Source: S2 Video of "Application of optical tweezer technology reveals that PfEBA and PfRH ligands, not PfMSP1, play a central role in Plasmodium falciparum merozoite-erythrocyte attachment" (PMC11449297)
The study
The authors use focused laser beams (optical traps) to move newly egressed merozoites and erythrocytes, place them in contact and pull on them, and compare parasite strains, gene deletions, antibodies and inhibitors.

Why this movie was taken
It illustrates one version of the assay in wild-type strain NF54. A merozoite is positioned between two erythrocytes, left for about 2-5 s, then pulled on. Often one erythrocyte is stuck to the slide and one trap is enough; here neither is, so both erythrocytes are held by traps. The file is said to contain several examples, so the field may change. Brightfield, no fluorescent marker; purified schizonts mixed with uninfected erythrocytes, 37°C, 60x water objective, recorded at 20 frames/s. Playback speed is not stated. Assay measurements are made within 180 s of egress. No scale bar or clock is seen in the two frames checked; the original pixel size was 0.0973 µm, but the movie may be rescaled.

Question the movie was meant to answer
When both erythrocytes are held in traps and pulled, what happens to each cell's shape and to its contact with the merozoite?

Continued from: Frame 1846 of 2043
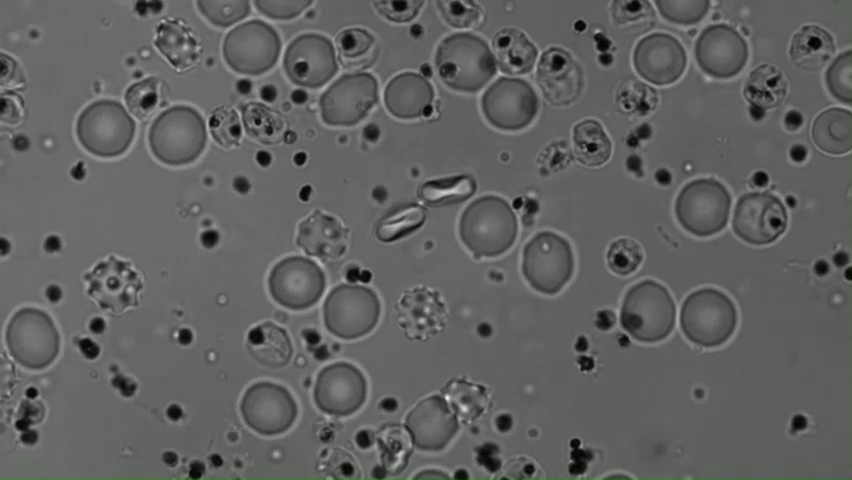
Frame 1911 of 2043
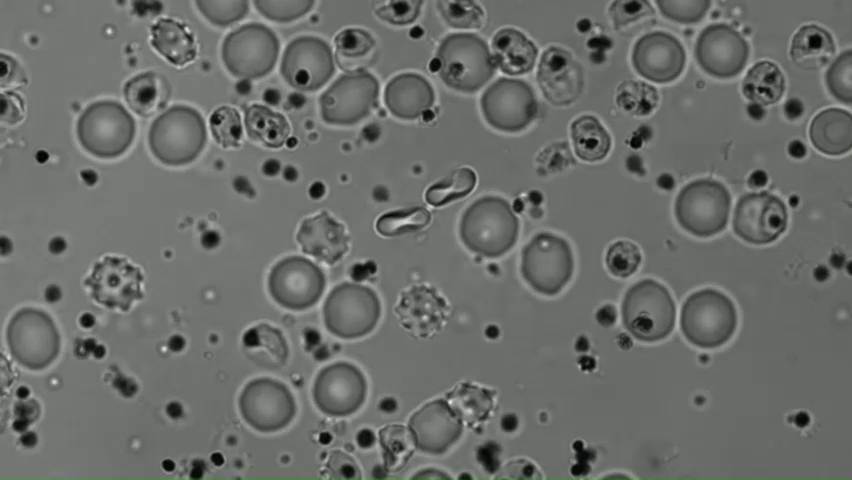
The merozoite bridge now works as a flexible hinge, holding the near ends together while both erythrocytes are reoriented at low load. The upper cell gradually tilts more steeply as the lower one swings flatter, mostly by mid-interval, so the line bends the opposite way from before. The narrow junction persists throughout, probably still spanned by the small merozoite. A small adhesive site would allow this pivoting, where broad membrane-to-membrane sticking should resist it; trap steering probably supplies the movement.

Neither cell lengthens again. Both keep rounded ends and now show clearer dumbbell profiles, consistent with biconcave discs that have recovered from the earlier stretch, although a focus shift across the field sharpens their outlines too. Neither contact has visibly failed, and no membrane is wrapping the merozoite or drawing it inward. Attachment has therefore outlasted the visible tension, without evidence of invasion.

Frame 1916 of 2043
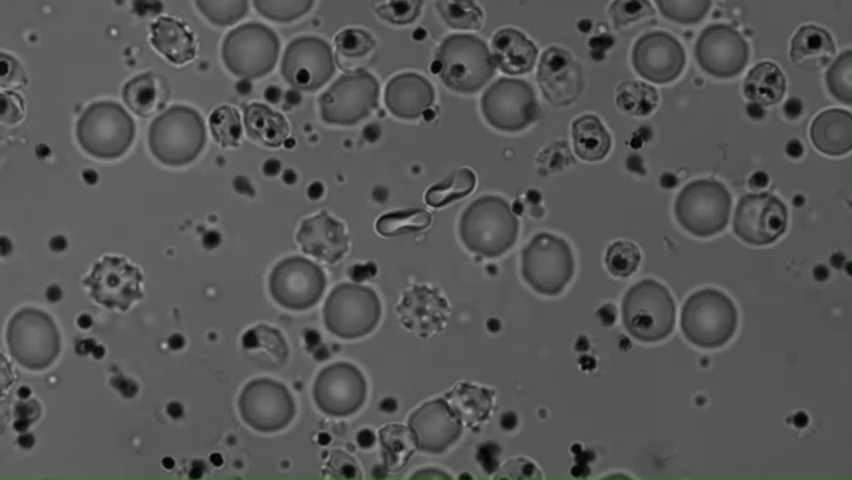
The merozoite-linked pair did not visibly change over this very short interval. Both erythrocytes keep their dumbbell profiles, lengths and tilts, and their near ends still meet at the same narrow junction. The hinge is therefore holding at rest, with the traps apparently still. Because no new stretch appears, this adds nothing about how strong either merozoite contact is, and there is still no sign of wrapping or entry.

Around them, free haemozoin-containing bodies and smaller particles shift only slightly and in different directions, as Brownian motion would produce, while the flat-lying and crenated erythrocytes stay in place. That argues against flow pulling on the pair. The whole field dims together, an illumination change, so the slightly darker cells do not indicate haemoglobin loss or any other cell response.

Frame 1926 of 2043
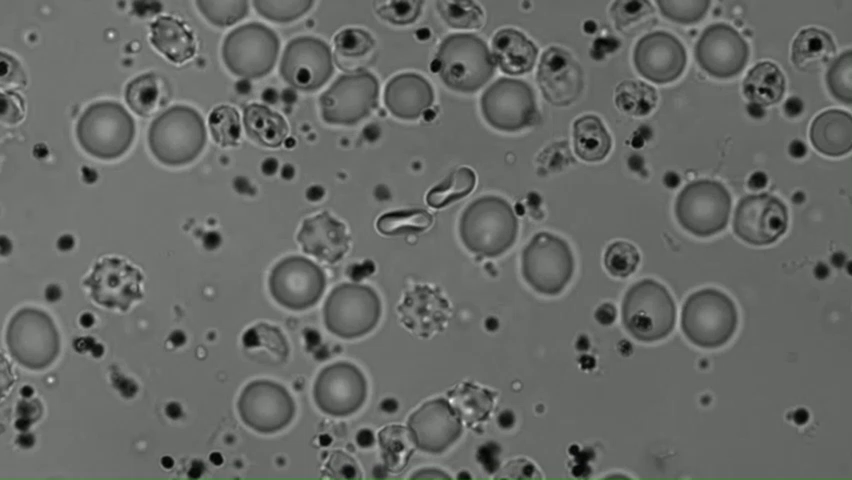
The merozoite-linked pair stays essentially at rest, its near ends still meeting at the same narrow junction. Both erythrocytes keep their lengths and dumbbell profiles. The lower one may look slightly slimmer, which would fit a small roll toward edge-on in its trap, but the change is too small to call stretching. With no new load visible, the junction's persistence shows only that the link survives at rest, and the membranes still show no wrapping or entry.

The field regains its brightness while the cells keep their form, which supports the earlier view that the dimming came from illumination. Free haemozoin-containing bodies jiggle by small, unmatched steps, and a faint particle near a crenated erythrocyte fades from view, probably by diffusing out of focus. The crenated cells keep their spikes, so their shape is stable over this short time and shows no recovery.

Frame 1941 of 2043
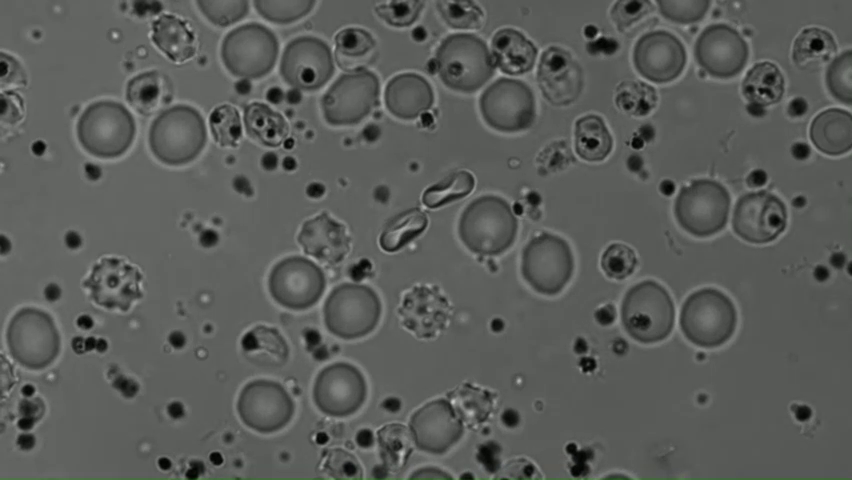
The merozoite-linked pair is moving again, with the lower erythrocyte swinging about the junction until the two cells lie nearly end to end. Most of the turn comes early and then slows. The line straightens and ends bent slightly the other way as the upper cell flattens a little. The near ends stay joined at the same narrow point, which further supports a small adhesive site acting as a hinge, probably the merozoite. A shifted trap probably drives the swing, since neighbouring cells stay put and flow is unlikely.

The far ends are now farther apart, but each cell keeps about its own length and blunt ends. The extra span therefore comes mostly from alignment, not membrane stretching. The lower cell shows slightly more of its dimpled face, which fits a small roll. This may be the start of another pull, but neither tip tapers as it did under the earlier tension, and neither contact has visibly failed.

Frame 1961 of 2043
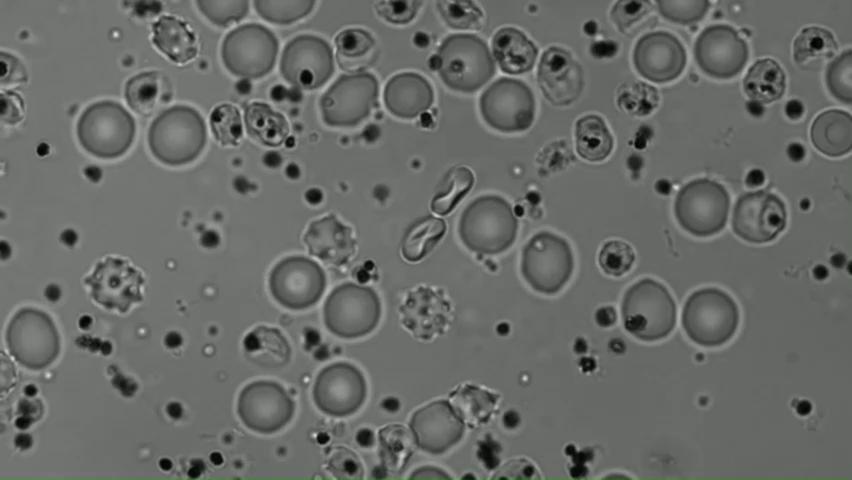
The merozoite bridge now transmits a sideways tow. The lower erythrocyte moves toward the flat-lying cell beside the pair, at a fairly steady pace, and the upper one then steepens as its near end is carried along. The upper cell's far end hardly moves, so one trap probably holds it while the other steers the lower cell. This makes simple side-by-side placement less likely, although trap torque could also help turn the upper cell.

The near ends stay joined at the narrow junction, where the merozoite is too small to resolve clearly. Neither cell lengthens or tapers, and the distance between their far ends shrinks slightly. The load is therefore low enough to be met by pivoting rather than membrane stretching, and the earlier suggestion that another pull was starting is not supported. Both contacts survive, with no visible wrapping or entry. The flat-lying neighbour stays put and round, so flow is an unlikely driver.

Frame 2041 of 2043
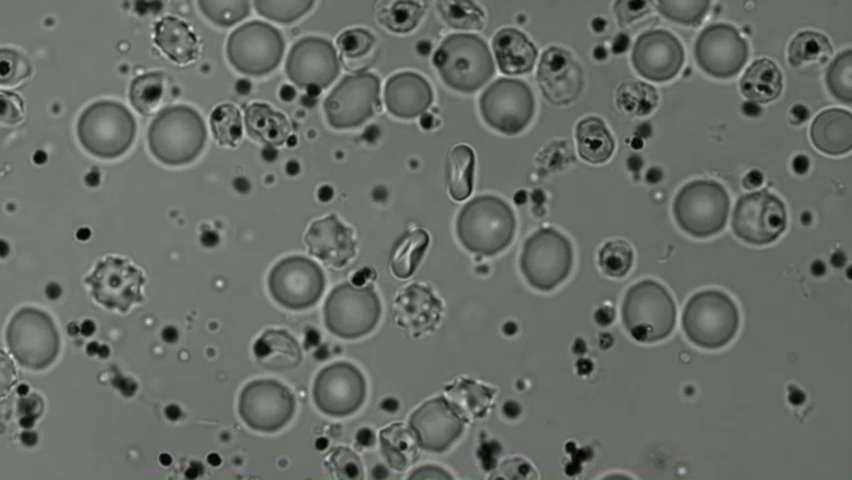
The merozoite's link to the upper erythrocyte fails under a renewed pull, while it stays attached to the lower one. The pair first swings into line and its far ends draw apart, then holds nearly still with the near ends joined. Late in the interval a gap opens abruptly, within four frames, and widens more slowly. The particle, almost certainly the merozoite, remains at the lower cell's near tip and travels with it, and none is evident on the upper cell.

Holding and then parting suddenly fits rupture of the weaker of two adhesive sites, as in the first test. This contact had survived an earlier pull that stretched the cells visibly, whereas now neither cell clearly lengthens before rupture. That hints that the bonds had weakened, or happened to fail at a lower load, rather than met a higher one; the force itself is not visible here.

Afterward both cells have rounded ends and biconcave profiles, with no lasting tether. The upper cell also turns steeper, freed from the line of pull or steered by its trap. The surviving attachment shows no sign of invasion.

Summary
A *P. falciparum* merozoite can bridge two erythrocytes through small adhesive sites, and the traps set that adhesion against the cells' elasticity. In the first field's upper group, a cell bridged to a round cell by a small dark body, possibly a merozoite, is drawn off and the body stays behind (233-253). In the main test, two lower erythrocytes meet flank to flank around a visible particle, probably the merozoite (by 336), open into a V (591) and swing into line (846). At 905-909 the right contact fails and the merozoite stays on the left cell. The field changes by 976.

In the second test, a trapped cell covers a particle on its neighbour's rim (1009-1017) and later tows that neighbour (1276-1431). Both turn edge-on and align (by 1696), and the bridge holds under visible tension. The cells then shorten, the lower by a little over a tenth (by 1846). The junction acts as a hinge (1911-1961), then ruptures abruptly under a renewed pull (2013-2017), leaving the merozoite on the lower cell. Neither test shows wrapping or invasion.

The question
Mostly answered for shape and contact, not for force. Under pulling, each erythrocyte first rotates into the line of force while keeping its biconcave profile, then stretches modestly. In the first test both cells lengthen slowly and snap back by about 5-7% at release. In the second, both look slimmer, with near ends tapered toward the merozoite (1696-1846), the lower longer by roughly 15% and the upper by roughly 10%, before recovering. Tilt and focus could contribute. In the one-trap version of the assay (the paper's S1 Video), a cell can be drawn into a much longer shape before it lets go.

The contacts are small and allow pivoting. In each test one fails abruptly while the merozoite stays on the other cell, without a lasting tether. Two tests and unknown forces prevent any measure of bond strength.

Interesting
1. One merozoite's two contacts differ in how long they last. Unequal bond numbers, apical orientation or host receptors could explain this, but random rupture would also leave one survivor. The asymmetry is fairly certain, its cause unknown. Label the apical end, swap the erythrocytes and repeat with calibrated traps.

2. The second bridge survives a pull that visibly stretches both cells, then fails in a later one that barely lengthens either. Its bonds may weaken with time or repeated loading, or rupture may simply be random at low load. Confidence is low to moderate, because tilt and focus differ between the pulls. Compare single and repeated pulls at matched force and matched time since egress.

3. A cell at the second field's lower edge hooks and crumples (by 1241), partly opens into a cup (1431), and ends rounder with a dark spot (2041), perhaps haemozoin of an infected cell. The crenated cells show no clear recovery, but echinocytosis after invasion lasts 5-10 minutes in other work (PMC4344246), longer than this recording. A relaxing fold may differ from it; confidence is low. Image membrane and calcium dyes, with and without merozoites or trapping light.

